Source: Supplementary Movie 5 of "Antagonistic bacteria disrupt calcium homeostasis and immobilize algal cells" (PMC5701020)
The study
The authors examine how the soil and freshwater bacterium Pseudomonas protegens interacts with the single-celled green alga Chlamydomonas reinhardtii, which swims with two flagella. They test what orfamide A, a cyclic lipopeptide secreted by the bacterium, does to the algae.

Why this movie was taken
It belongs to a set of four recordings of wild-type C. reinhardtii, before and after orfamide A, and before and after methanol, the solvent in which orfamide A is dissolved. This one is the solvent control after addition: methanol without orfamide A, and no bacteria. Algae grown in TAP medium (about 3 million cells per ml) sit in an open drop of roughly 20 µl on a glass slide, and the liquid is added carefully from above. Single panel, bright-field microscopy at ×200, shown in grey; no stain or fluorescent marker. The methods give recording as 30–60 s after addition for the orfamide A movies; the exact delay here and the frame interval are not stated, and no clock is printed. Scale bar 100 µm.

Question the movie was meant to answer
How do the algal cells behave, and do they move, after the solvent alone is added?

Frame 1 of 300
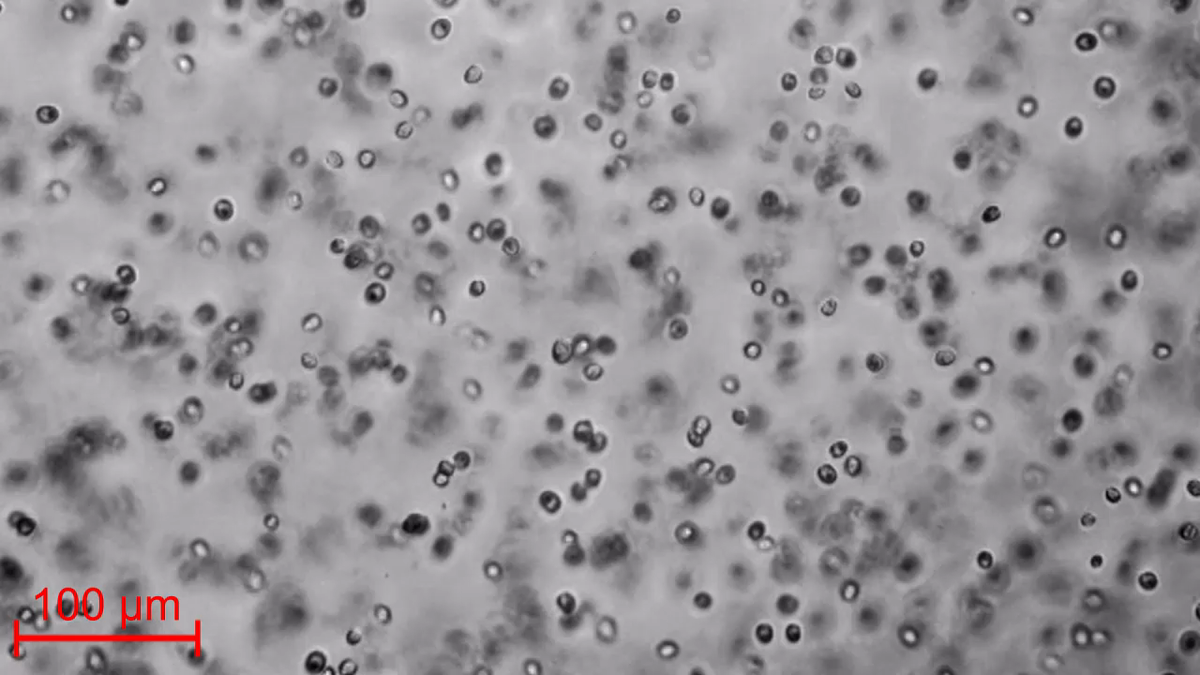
Each Chlamydomonas cell here is a free-living alga about 10 µm across, filled mostly by a cup-shaped chloroplast whose refraction and absorption make the body stand out without a stain. Two front flagella normally pull it through water in a breaststroke of roughly 50 beats per second, at about 100 µm/s. Dynein motors slide the microtubule doublets to drive that beat, ATP powers it, and calcium tunes its waveform. From other work, a strong calcium rise, as after acid shock, can make the cell shed its flagella and stop swimming at once. Swimming is therefore a quick readout of whether the flagella are attached and beating. This control asks whether methanol, or the disturbance of adding liquid, is enough to stop them.

After solvent addition, the cells are intact as far as this resolution shows: round to slightly oval, with crisp outlines in the focal plane and no obvious burst bodies. Many others are blurred because they lie at other depths, so the population is spread through the open drop rather than all settled on the glass. Some cells sit in pairs or loose groups, which could be clumps, unseparated daughters or overlap in depth. Flagella are not resolved, and one frame cannot distinguish swimming from drifting or resting cells; displacement in later frames must decide.

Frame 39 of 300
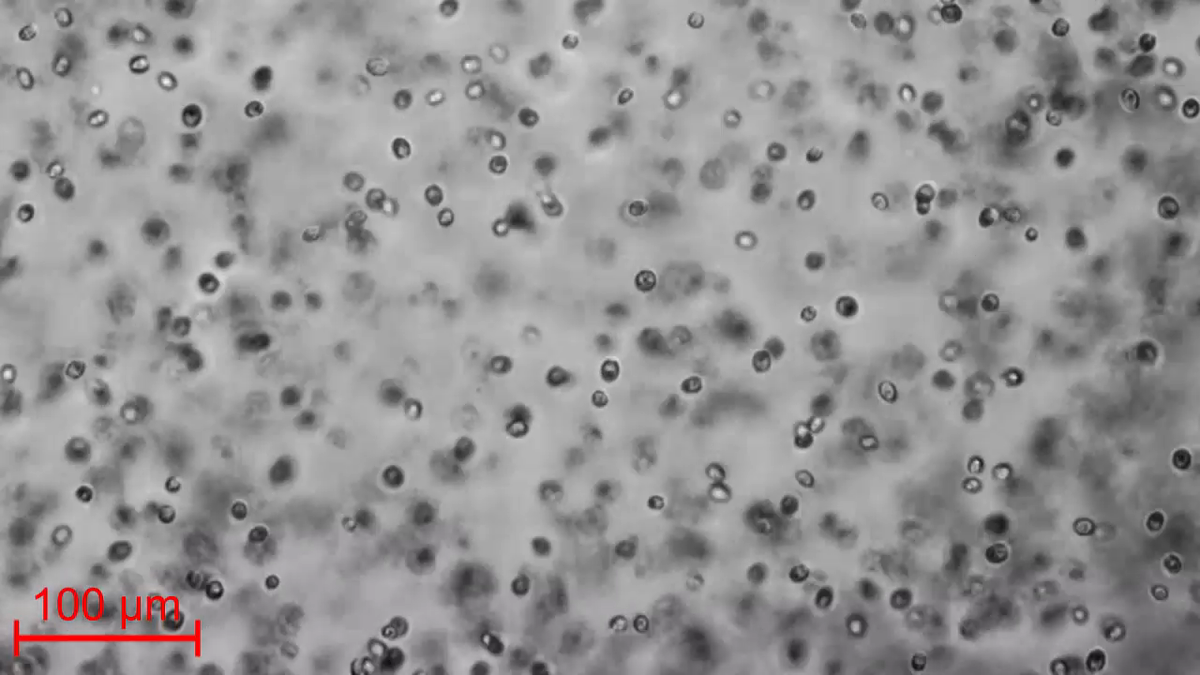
The algae are swimming after solvent addition, each on its own heading. From one sampled moment to the next nothing can be matched, but between the most closely spaced consecutive frames many focused cells can be. They advance about 9 µm, the middle half between 7 and 11 µm, so most move at similar speed.

Neighbours 15–40 µm apart head in nearly unrelated directions: about a third point roughly opposite ways, as random headings would. Beating flagella, each pair pulling its own cell, explain this. Flow is the main alternative, because in other drops methanol mixing and evaporation stir the liquid and would sweep along even cells without flagella, but a current should carry near neighbours together. The shared part here averages only about 2 µm per step, which could be a weak current or a slight common heading. Every third interval is about half as long as the others, so uneven steps mean nothing biologically.

The earlier pairs and loose groups are gone and hardly any cell stays put, so few are stuck to the glass. Cell bodies remain compact and sharply outlined when in focus, with no obvious swelling, lysis or mass settling, so the solvent causes no gross damage over this interval.

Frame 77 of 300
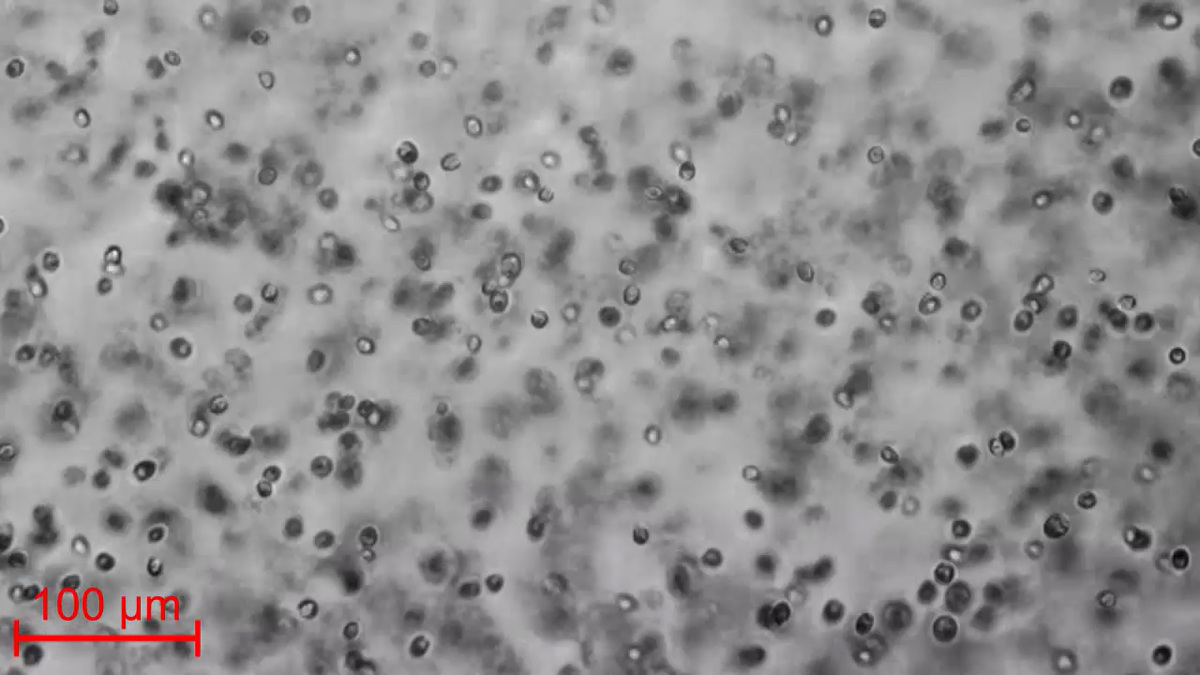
The algae keep swimming with no sign of slowing: over the shortest steps focused cells still advance about 9 µm, and close neighbours still head in unrelated directions, about a third of them roughly opposed. Over about six frames the whole arrangement is replaced, as expected when cells about 20–30 µm apart each travel several times that distance. The unstated frame interval still prevents a speed in micrometres per second.

Cell groupings are equally short-lived. The dense patch toward the upper left was not there about six frames earlier, and other pairs and clusters come and go just as fast. Most are therefore probably chance overlaps at different depths, which weakens the earlier idea of clumps or unseparated daughters. The view is also filling: cells now shadow nearly 40% of it, against about 30% at the start, so more algae lie above or below the focal plane.

Sustained, independent motion fits flagella that are still attached and beating. A single mixing pulse from the added drop should fade and would not send neighbours opposite ways. Focused bodies remain compact, with no obvious lysis.

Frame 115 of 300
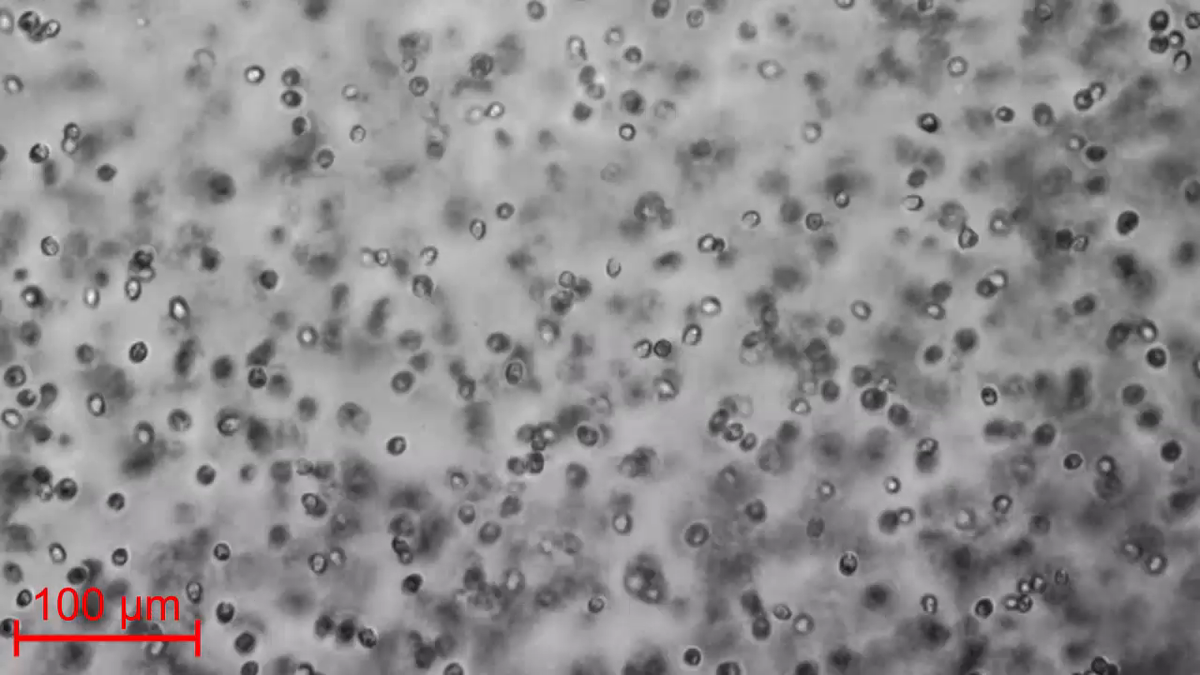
The algae show no change in behaviour: focused cells still advance about 9 µm in the shortest steps, and the arrangement of cells is replaced about every six frames, as before. What this adds is persistence. Only about one matched cell in twenty moves less than 3 µm in such a step, and some of those are probably swimming along the line of sight, so any arrested fraction among focused cells is small. Sharp bodies are constantly replaced among blurred ones and no layer of motionless cells builds up in focus.

Neighbouring oval cells point their long axes in different directions. A swimmer usually travels along its long axis, so this agrees with their measured headings, which remain almost unrelated between neighbours. Cells tumbling in a current could show the same mix of axes, but not the same mix of paths. Flagella are therefore probably still attached to most cells, with dynein supplied with ATP, and methanol has not set off a deflagellation response across the population. A weak current, or a shared heading, adds only about 1 µm per step. Blurred cells are gathering more densely toward the right and lower sides.

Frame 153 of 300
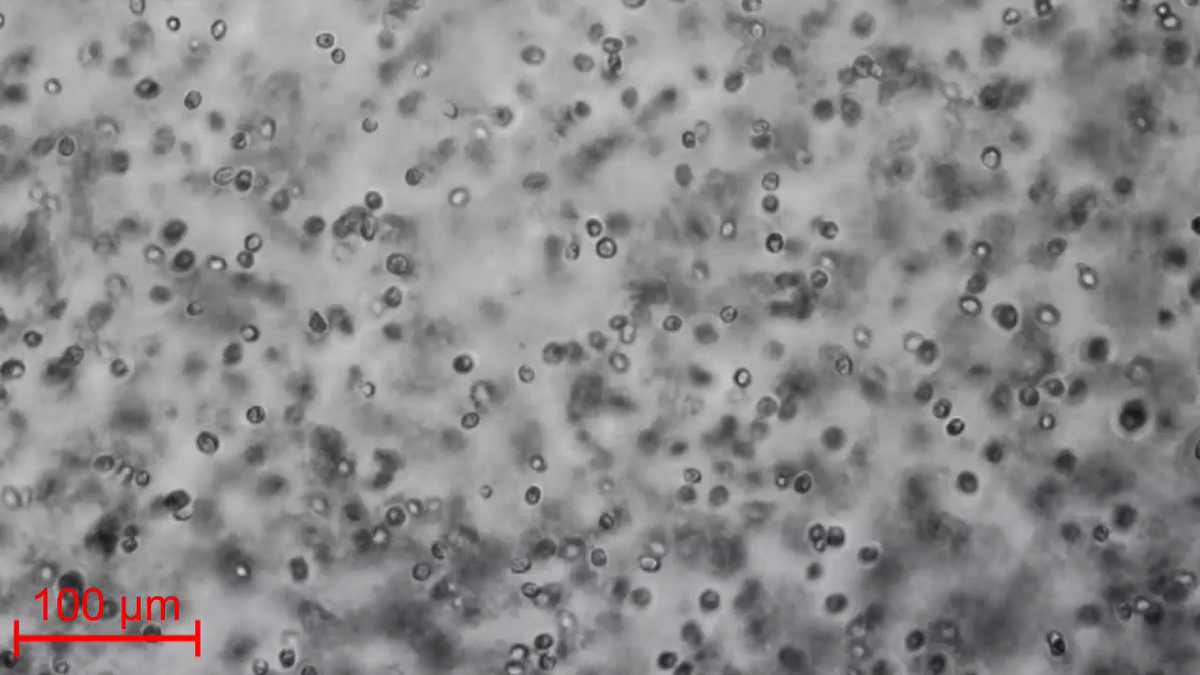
The algae keep swimming at an unchanged pace: focused cells again advance about 9 µm in the shortest steps, near neighbours hold unrelated headings, and the arrangement of cells is replaced about every six frames. So the flagellar beat that probably drives them has not run down.

The drop under view is meanwhile becoming more crowded. Cells now shadow about 43% of it, against 30% at the start, and blurred cells stay denser toward the right and lower sides although individuals are constantly exchanged. That lean was already faint at the beginning. Drop thickness, light-guided swimming, settling or slow convection could explain it, and nothing here chooses between them.

Left of centre, three or four similar small outlines stand in a short, evenly spaced row, where no such row stood just before. They could be one cell repeated by the video or several cells lined up by chance, so the row says little about speed. Focused bodies remain compact, without visible lysis.

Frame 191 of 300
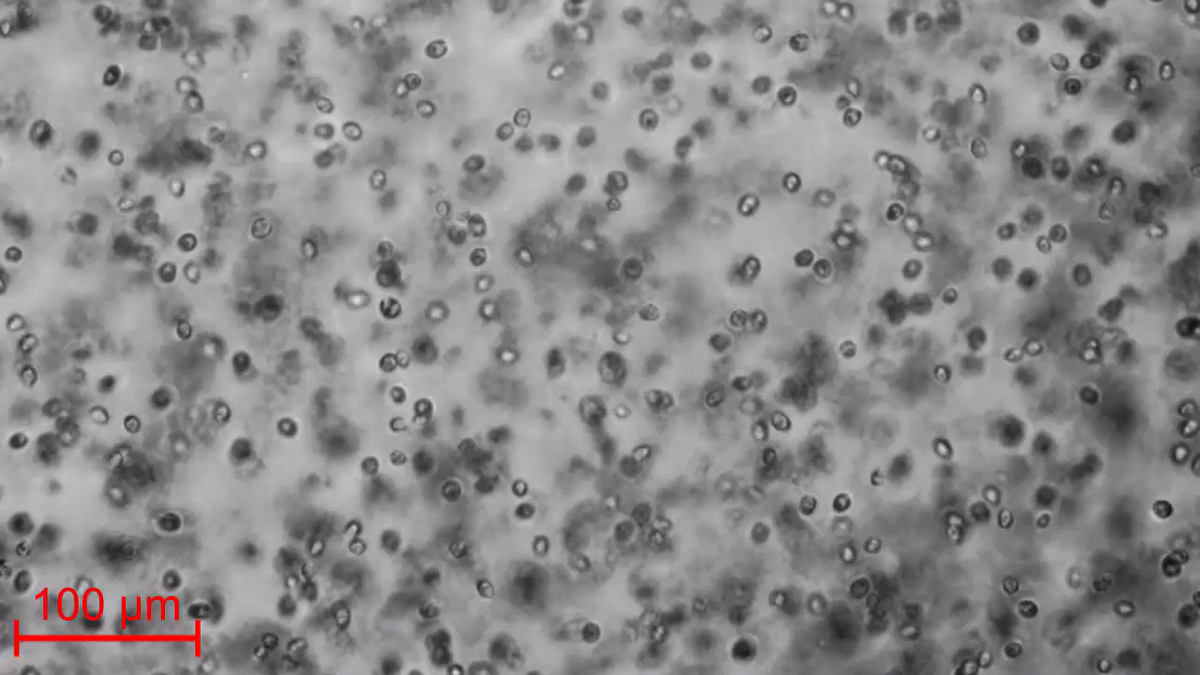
The algae still swim without visible slowing: focused cells advance about 9 µm in the shortest steps, as at the start, and close neighbours point in unrelated directions, about a third of them opposed. Half-way through the recording and beyond, the population shows no spreading loss of motility, as a progressive solvent effect on flagellar attachment or beating would be expected to produce. Sustained, ATP-driven beating is the best explanation, since a current should carry near neighbours together.

The evenly spaced row seen earlier vanished at once and no equally clear one stands out now. Crowding, in contrast, has built up steadily: cells shadow about 46% of the view, against 30% at the start, and blurred patches spread over much of it while remaining densest toward the right and lower sides. Individuals come and go, so this is a growing accumulation of passing cells rather than a settled layer. Focused bodies remain compact, with no evident lysis.

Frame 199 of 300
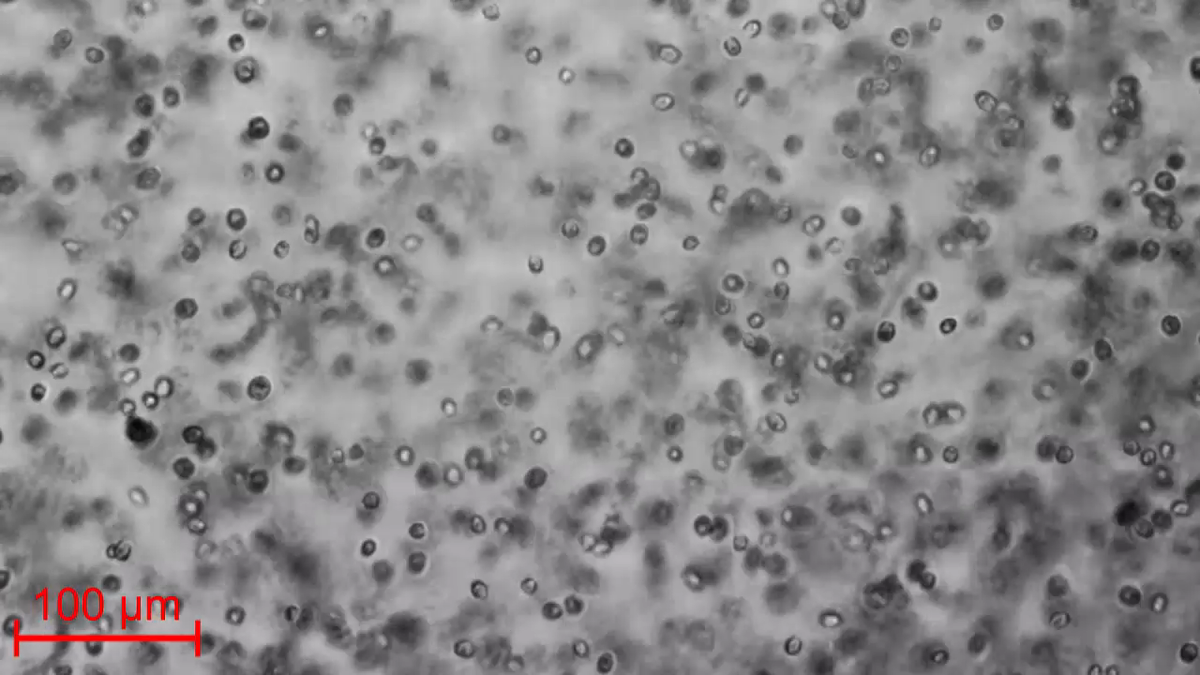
At least some of the algae are clearly swimming under their own power. In the left part of the drop, two dark, similarly focused bodies can be followed through every frame from 195. They travel almost straight toward each other, each covering about 15 µm in a long step and 8–9 µm in the short step from frame 197 to 198, and at frame 199 they meet. The very dark body there is therefore these two cells crossing in the line of sight, not a clump. A current cannot carry two such close neighbours steadily in opposite directions along the same line, whereas each cell pulling with its own flagella does exactly this.

Other cells around them move along still other paths at similar speed. Any local flow must be weak beside the swimming, because the average shared shift is between 1 and 2 µm in a short step of about 9 µm.

Methanol still causes no visible arrest across the population, and focused bodies remain compact without evident lysis.

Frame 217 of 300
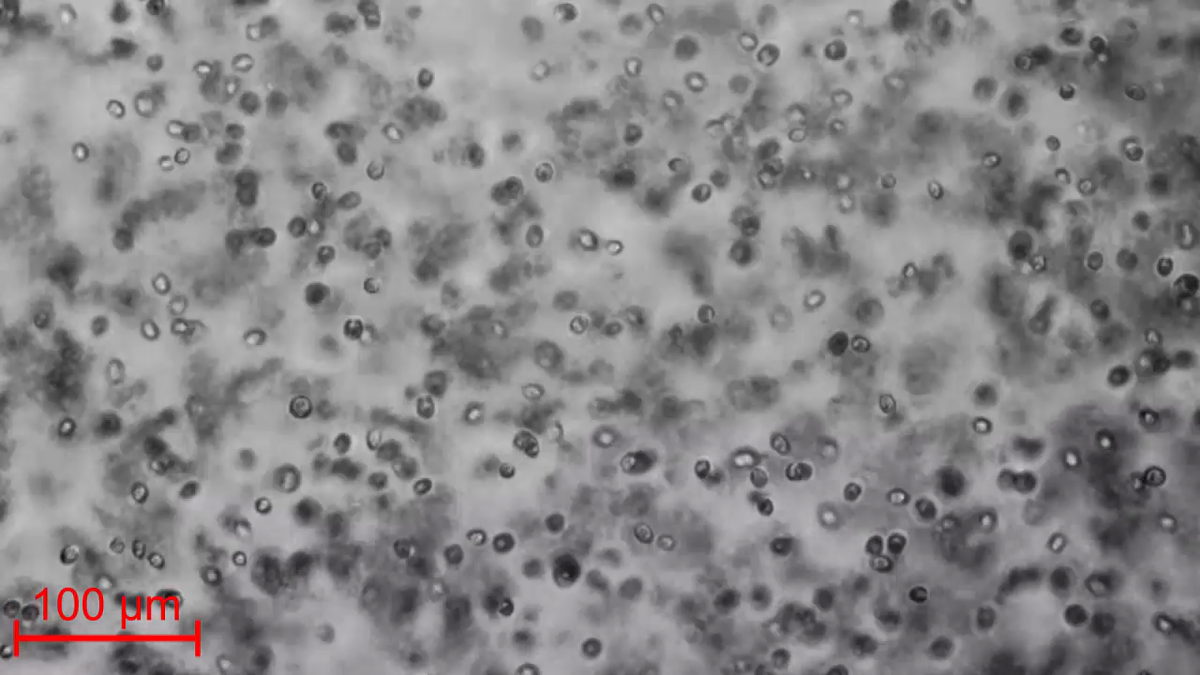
The algae go on swimming with no sign of slowing, and focused cells still advance about 9 µm in the shortest steps. The very dark body noted earlier on the left comes apart in the very next frame: its two cells stand on opposite sides of the meeting point, each having kept its heading. Two swimmers passing at different depths would do this, and no group travels on together.

One sharply ringed cell can be followed from frame 214 to 217. It advances steadily along a nearly straight path, but at roughly half the pace of most neighbours, about 4 µm in the short step. It may be swimming partly toward or away from the viewer, or may simply be a slower cell. Around it, close neighbours hold almost unrelated headings, so a common current isn't what carries them.

Cells in focus stay compact, with no visible lysis or motionless layer, so methanol still shows no delayed arrest.

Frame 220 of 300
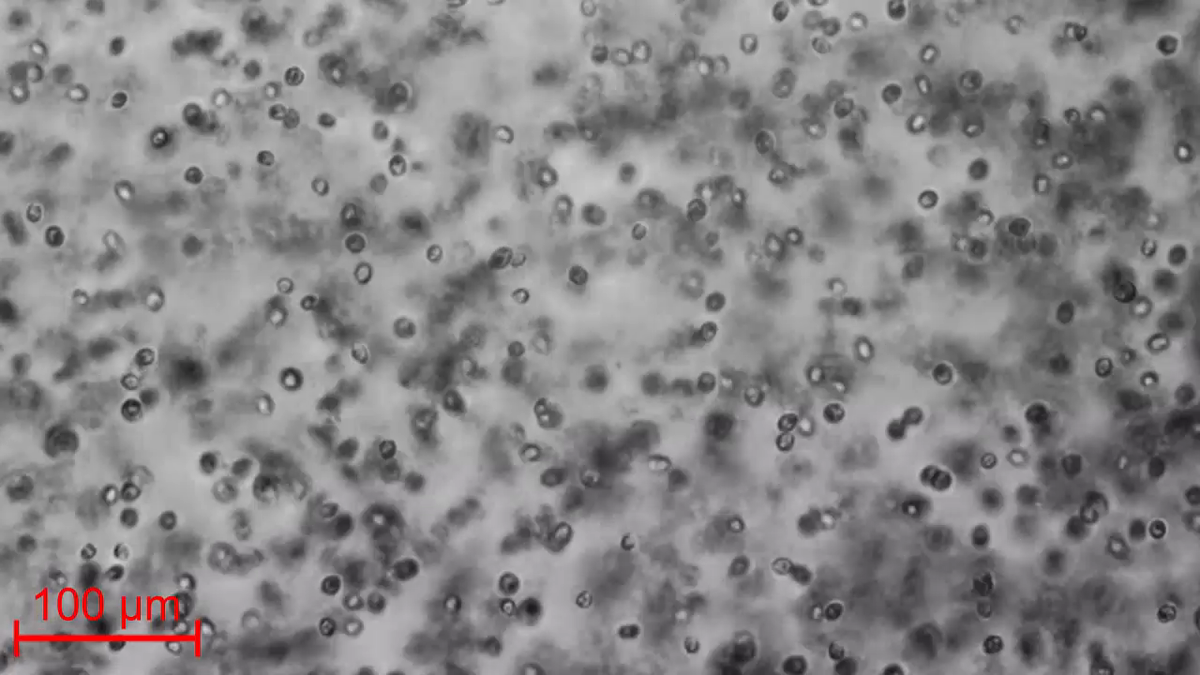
The algae keep swimming, and here some neighbours happen to share a heading. In the left part of the drop, the sharply ringed cell can be followed through all three steps, advancing only about 16 µm in total. Two neighbours, matched more tentatively, go much the same way, covering roughly 30 and 45 µm, the latter about what a typical cell covers in this time. All three take their shortest step in the middle because that interval is about half as long as the others, so this is no sign of an unsteady current.

Their different distances fit swimmers of different vigour, or tilted differently to the focal plane, more simply than one current. Across the whole view, cells matched over the middle step point in many directions, and their average shift is only about 1.5 µm against a typical 9 µm. A weak current, or a slight shared tendency such as a response to light, could supply that small part.

Methanol still causes no visible population-wide arrest or lysis.

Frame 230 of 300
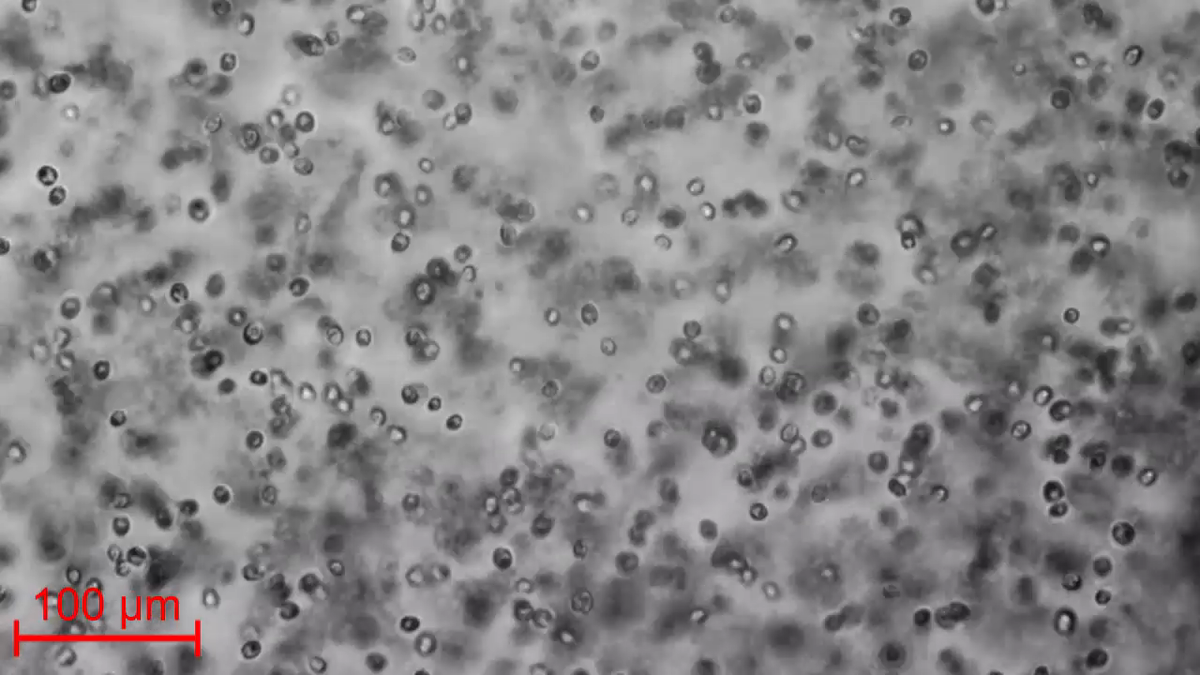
The algae keep swimming without visible slowing, each on its own path. In the lower left, over the short step from frame 227 to 228, some cells move about 7–8 µm one way, a dark pair to their left goes about 8 µm the opposite way, and others nearby go sideways. Across the whole view in this interval focused cells advance about 9 µm in such a step, and more than a quarter of close neighbours point roughly opposite ways.

A current sweeping everything one way cannot explain this, and a single local eddy would still carry near neighbours together. Independent beating of each cell's flagella explains both the mixed headings and the similar step lengths. The average shift of the whole population is now under 1 µm per short step, so flow adds little here.

Across longer gaps most cells can't be matched. Focused bodies remain compact, with no motionless layer, so methanol still causes no visible population-wide arrest or lysis.

